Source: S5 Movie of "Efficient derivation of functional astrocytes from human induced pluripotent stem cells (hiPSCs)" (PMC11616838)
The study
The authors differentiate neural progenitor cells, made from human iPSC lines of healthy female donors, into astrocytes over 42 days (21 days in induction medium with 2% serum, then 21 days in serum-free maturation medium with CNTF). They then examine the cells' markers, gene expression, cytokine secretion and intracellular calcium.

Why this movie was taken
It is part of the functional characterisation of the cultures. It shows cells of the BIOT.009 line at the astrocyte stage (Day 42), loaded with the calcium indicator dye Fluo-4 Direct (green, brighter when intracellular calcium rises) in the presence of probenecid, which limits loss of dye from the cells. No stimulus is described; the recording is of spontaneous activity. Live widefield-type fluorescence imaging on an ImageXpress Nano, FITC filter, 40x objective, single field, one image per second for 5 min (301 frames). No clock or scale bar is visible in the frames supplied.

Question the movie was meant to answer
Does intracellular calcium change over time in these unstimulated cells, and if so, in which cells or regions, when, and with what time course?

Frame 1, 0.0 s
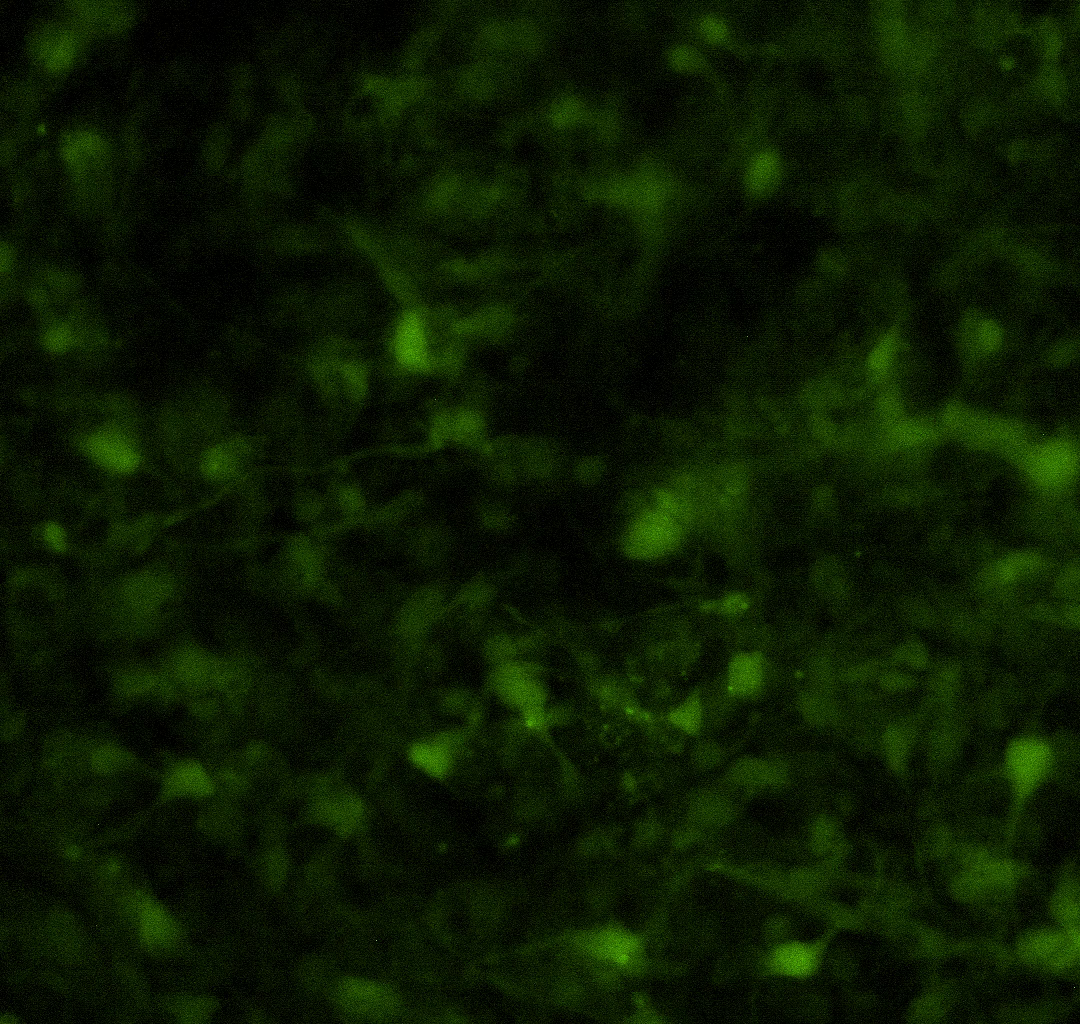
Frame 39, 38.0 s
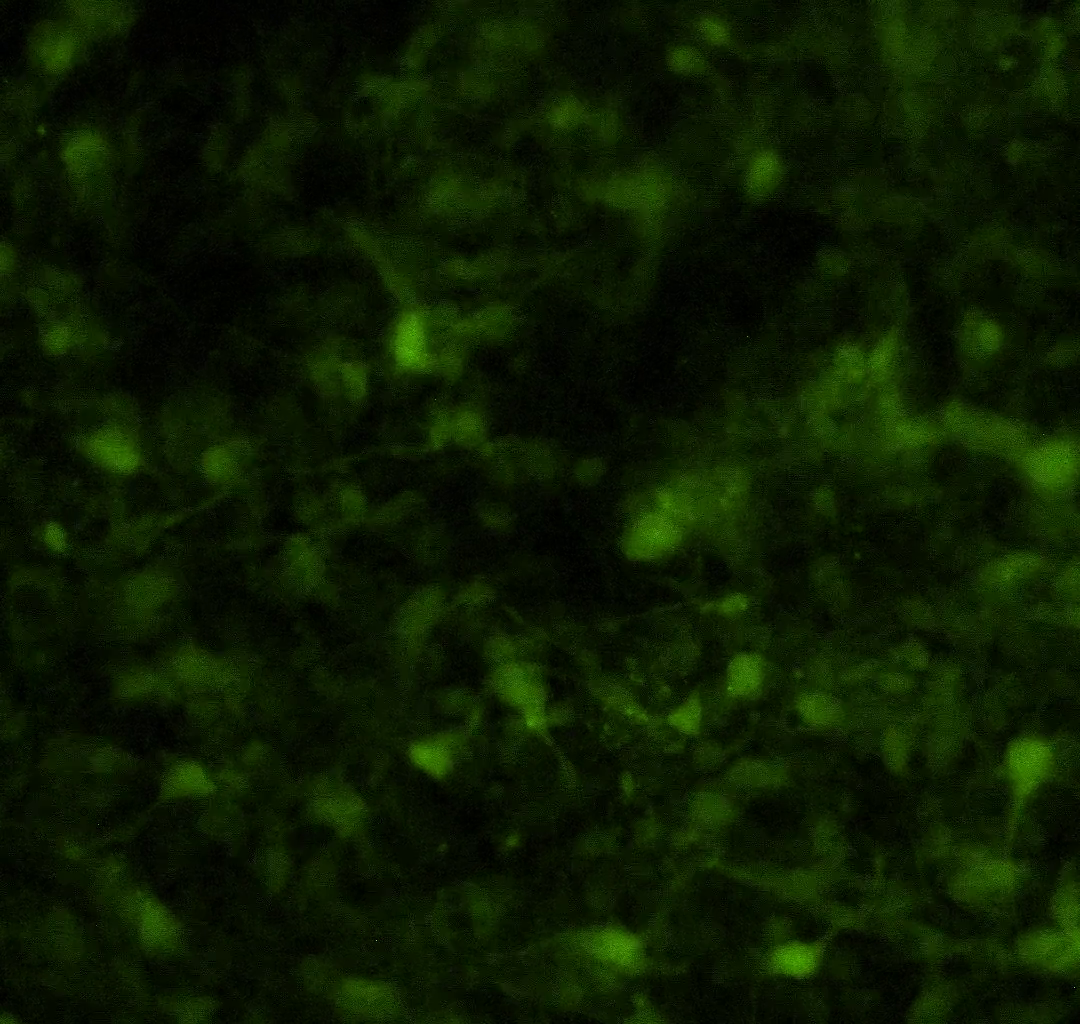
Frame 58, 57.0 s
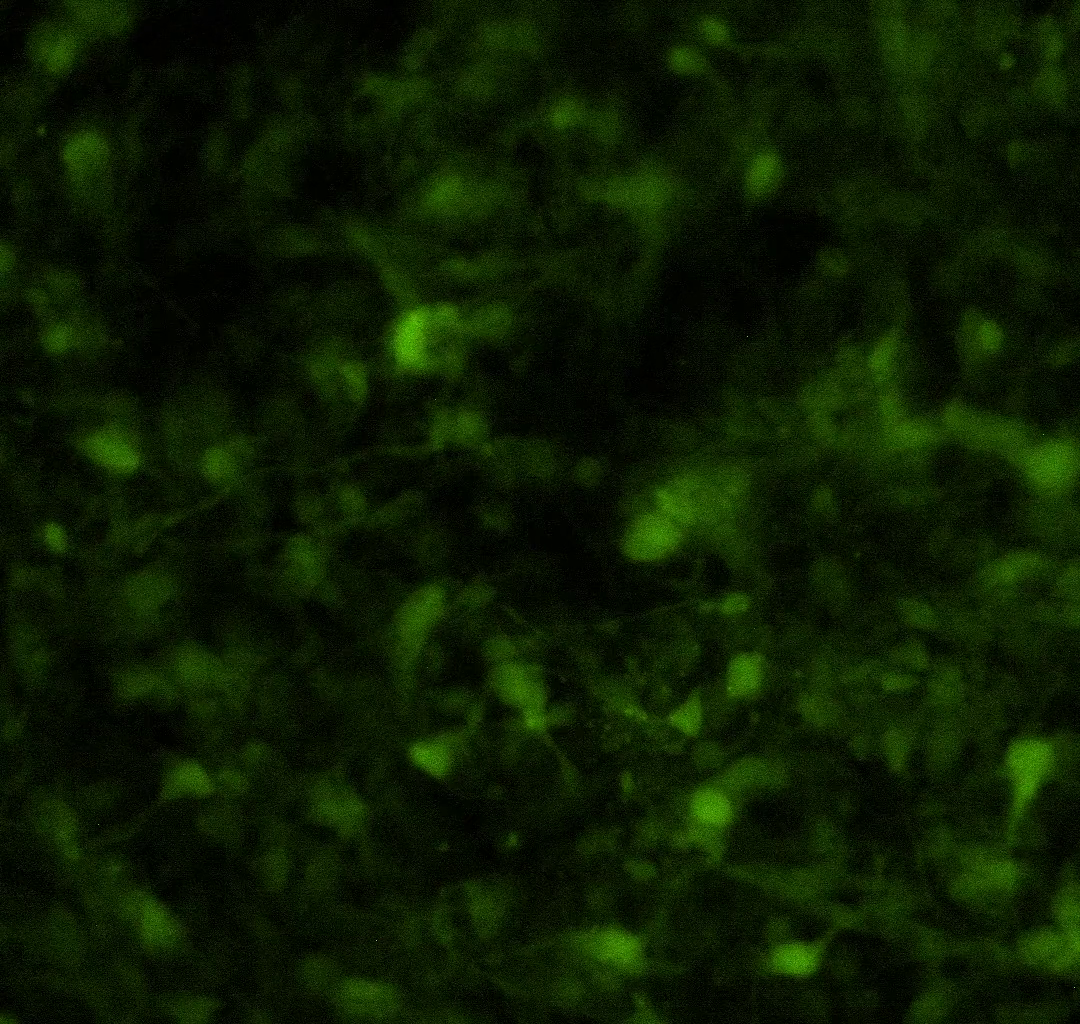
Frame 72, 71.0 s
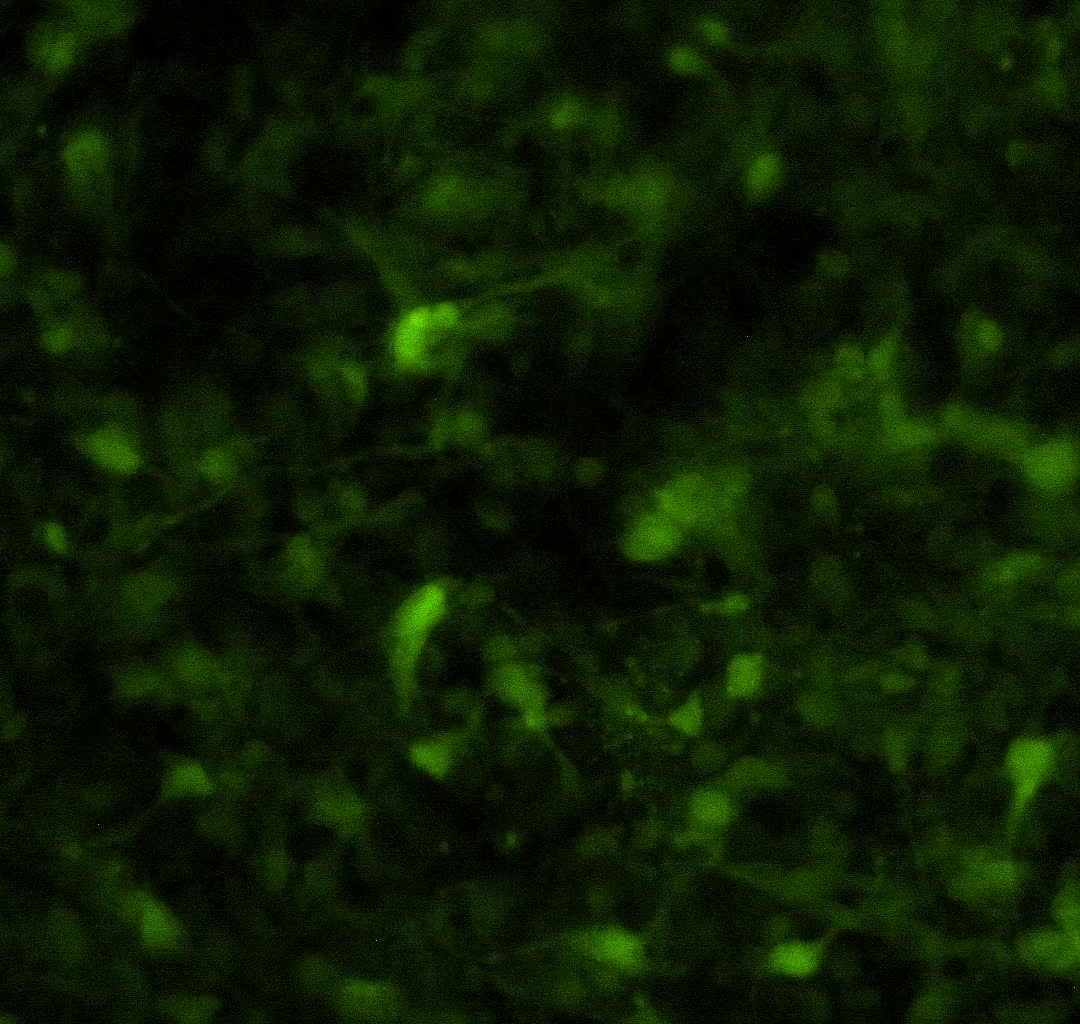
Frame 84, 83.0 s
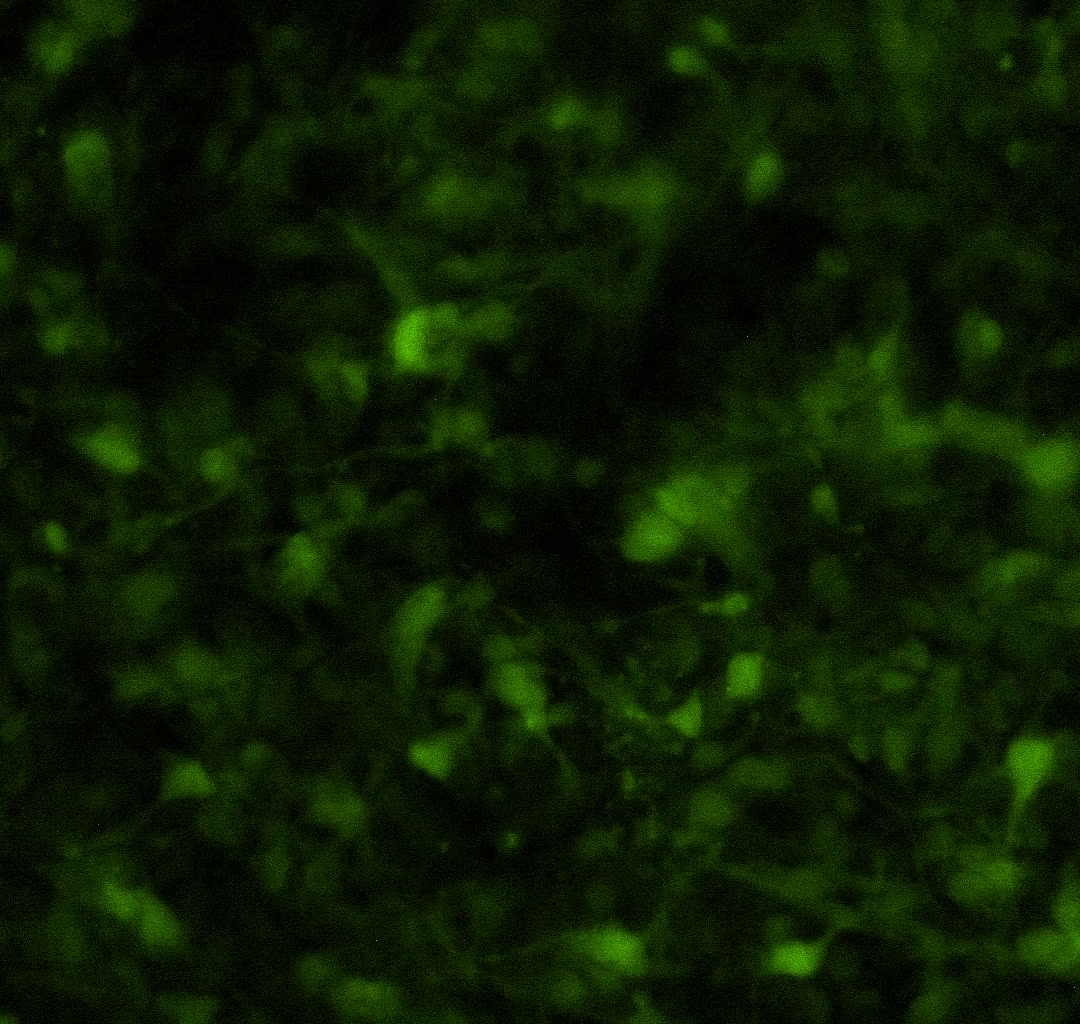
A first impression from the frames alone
The soma keeps a rhythm of about 45 s even after the ordered process wave breaks down. The soma is lit at the start and clears by about 10 s, then peaks near 41, 91, 137, about 180, 222 and 268 s, so its intervals are roughly 42-50 s. At about 180 s process and soma rise together, and near 268 s the process rises only faintly and not first, yet the soma stays close to schedule. A passive follower should lose timing when its driver fails. The soma may therefore be a slower oscillator of its own, entrained 1:2 by the process early on. This is an alternative to simple conduction block and was not drawn out in the notes.

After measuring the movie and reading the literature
A cell body may keep its own beat
In one human stem-cell-derived astrocyte-like cell, calcium waves along a long process at first set off every second pulse of the cell body, but in two of six timed pulses the cell body rose with, or seemingly before, the process, which hints at a rhythm of its own without proving it.

What cannot be done comes first. Severing the process, which would decide the question, is impossible here, and the available test of the soma's own clock against wave arrival came out undecided. Everything below concerns one soma and one process in one movie.

The observation stands. At the lower left, waves run inward along a process at 28, 53, 78, 102, 128 and 153 s, about 25 s apart. The soma rises at 36.8, 87.4, 132.4, 178.4, 217.2 and 260.2 s, intervals 39-51 s. The waves at 53 and 102 s fade at its neck. The soma follows the process by 8.6-9.5 s in three of six events and by 4.7 s in one; it rises with the process at 178 s; at 260 s its half-rise and peak precede those of the mid-process. Drift, repeated frames and saturation do not explain this.

The proposed cause, a slower oscillator in the soma, is plausible but untested. The near-constant intervals, changing delay and slow ramps before later upstrokes favour it. Several measurements speak against it or weaken it. The soma's clock predicts better than wave arrival in only two or three of five cases, 4.8 against 6.0-7.3 s. Soma intervals tend to track wave intervals (r about 0.6, n = 5). An uncoupled clock would seldom fall so close to the waves (p about 0.01 and 0.003, windows chosen afterwards). In the last event low-threshold onsets overlap at 255-258 s, so 'soma first' is not secure, and a small process bump at 241-246 s sits close to a brightness step. Failed waves raise the soma baseline. I therefore put a coupled soma oscillator at about 50% and a follower with slow summation at about 30%. Exact 1:2 entrainment is doubtful, since 45-46 s is not twice 25 s.

No second pair was found in the five other movies, but eligible pairs were almost absent, so this says little. Roughly 40-55 s spiking is ordinary.

The paper reports intervals near 50 s, and Figure 5D appears to plot this same soma. That panel is labelled BIOT.021 and the movie BIOT.009; panel C and S4 conflict in the opposite sense. The process is not plotted.

The nearest opened paper, PMC6284150, already models soma and processes as separate coupled compartments with the soma slower; PMC11089000 shows waves failing before the soma. What is left as new is the beat-by-beat change of delay in one unstimulated cell.

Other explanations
1. Follower with threshold or refractory block, with residues of failed waves adding up slowly. About 30%. For: 3 of 6 events at the usual delay, alternate waves dying at the neck, raised baseline after two failed waves, non-chance timing. Against: zero delay at 178 s, late or absent wave at 260 s.
2. Both driven by another unseen input (second process, neighbour, out-of-focus cell). About 15%. For: simultaneous rise at 178 s and overlapping low-threshold onsets at 255-258 s; widefield, crowded layer. Against: no other region correlates with the soma above r = 0.6 at lags of +/-15 s except its process and a small nearby patch; a driver of only some events would escape this.
3. Imaging artefact or coincidental field-wide activity at 178-182 s. About 5%. 11 regions rise then, against 1-17 in five control windows, so it is not exceptional.
Caveat to all: soma and process may be two overlapping cells. Activity is continuous through a tapering neck, but there is no membrane label.

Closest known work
Nearest, PMC6284150 (opened): model of an astrocyte with soma and processes as separate excitable compartments coupled by diffusion; the soma spikes less often than the processes, and the paper cites experiments showing this. Differs: noise-driven with broad soma intervals; the passages read do not show a regular soma beat slipping against a regular process beat.
PMC11089000 (opened): signals run from distal processes to soma over seconds, and some fade before it; propagation depends on arousal and prior calcium. Differs: in vivo, no regular soma cycle.
PMC11649242 (opened): threshold for soma activation, inward before and outward after it. Differs: sensory-evoked.
PMC3342170 (opened): regular pacemaker-type oscillations in human NT2 astrocytes, mean interval 93 s. Differs: no soma-process comparison.
PMC7957061 (opened): modelled 100-500 Hz fluctuations in thin processes; not close.
PMC10278990 (not opened, abstract): signals begin in processes and reach the soma, which oscillates.
Left as new: in one cell, the changing delay (9 to 5 to 0 s, back to 8.6 s, then apparently negative) between a 25 s process and a 45 s soma.

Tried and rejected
Clean soma-first reversal at 268 s: kept only for half-rise and peak; low-threshold onsets overlap. Own clock clearly better than wave arrival: not supported, 2-3 of 5. Fully uncoupled soma: unlikely. Exact 1:2 locking: doubtful. Pair search 1 too permissive and discarded; search 2 missed the known pair and does not count; search 3 recovers it (2 hits in S5, 0.28 expected by chance; the second hit is another process region and a neighbour) but had nothing eligible in S6, S3 and S4; extended to S1 and S2 in a check. The S3 kymograph showed a slow line crossing in about 130 s, not taken as a calcium wave. Bootstrap in a check crashed and was redone in a check. The seed map gave no external driver, but would miss an occasional one.

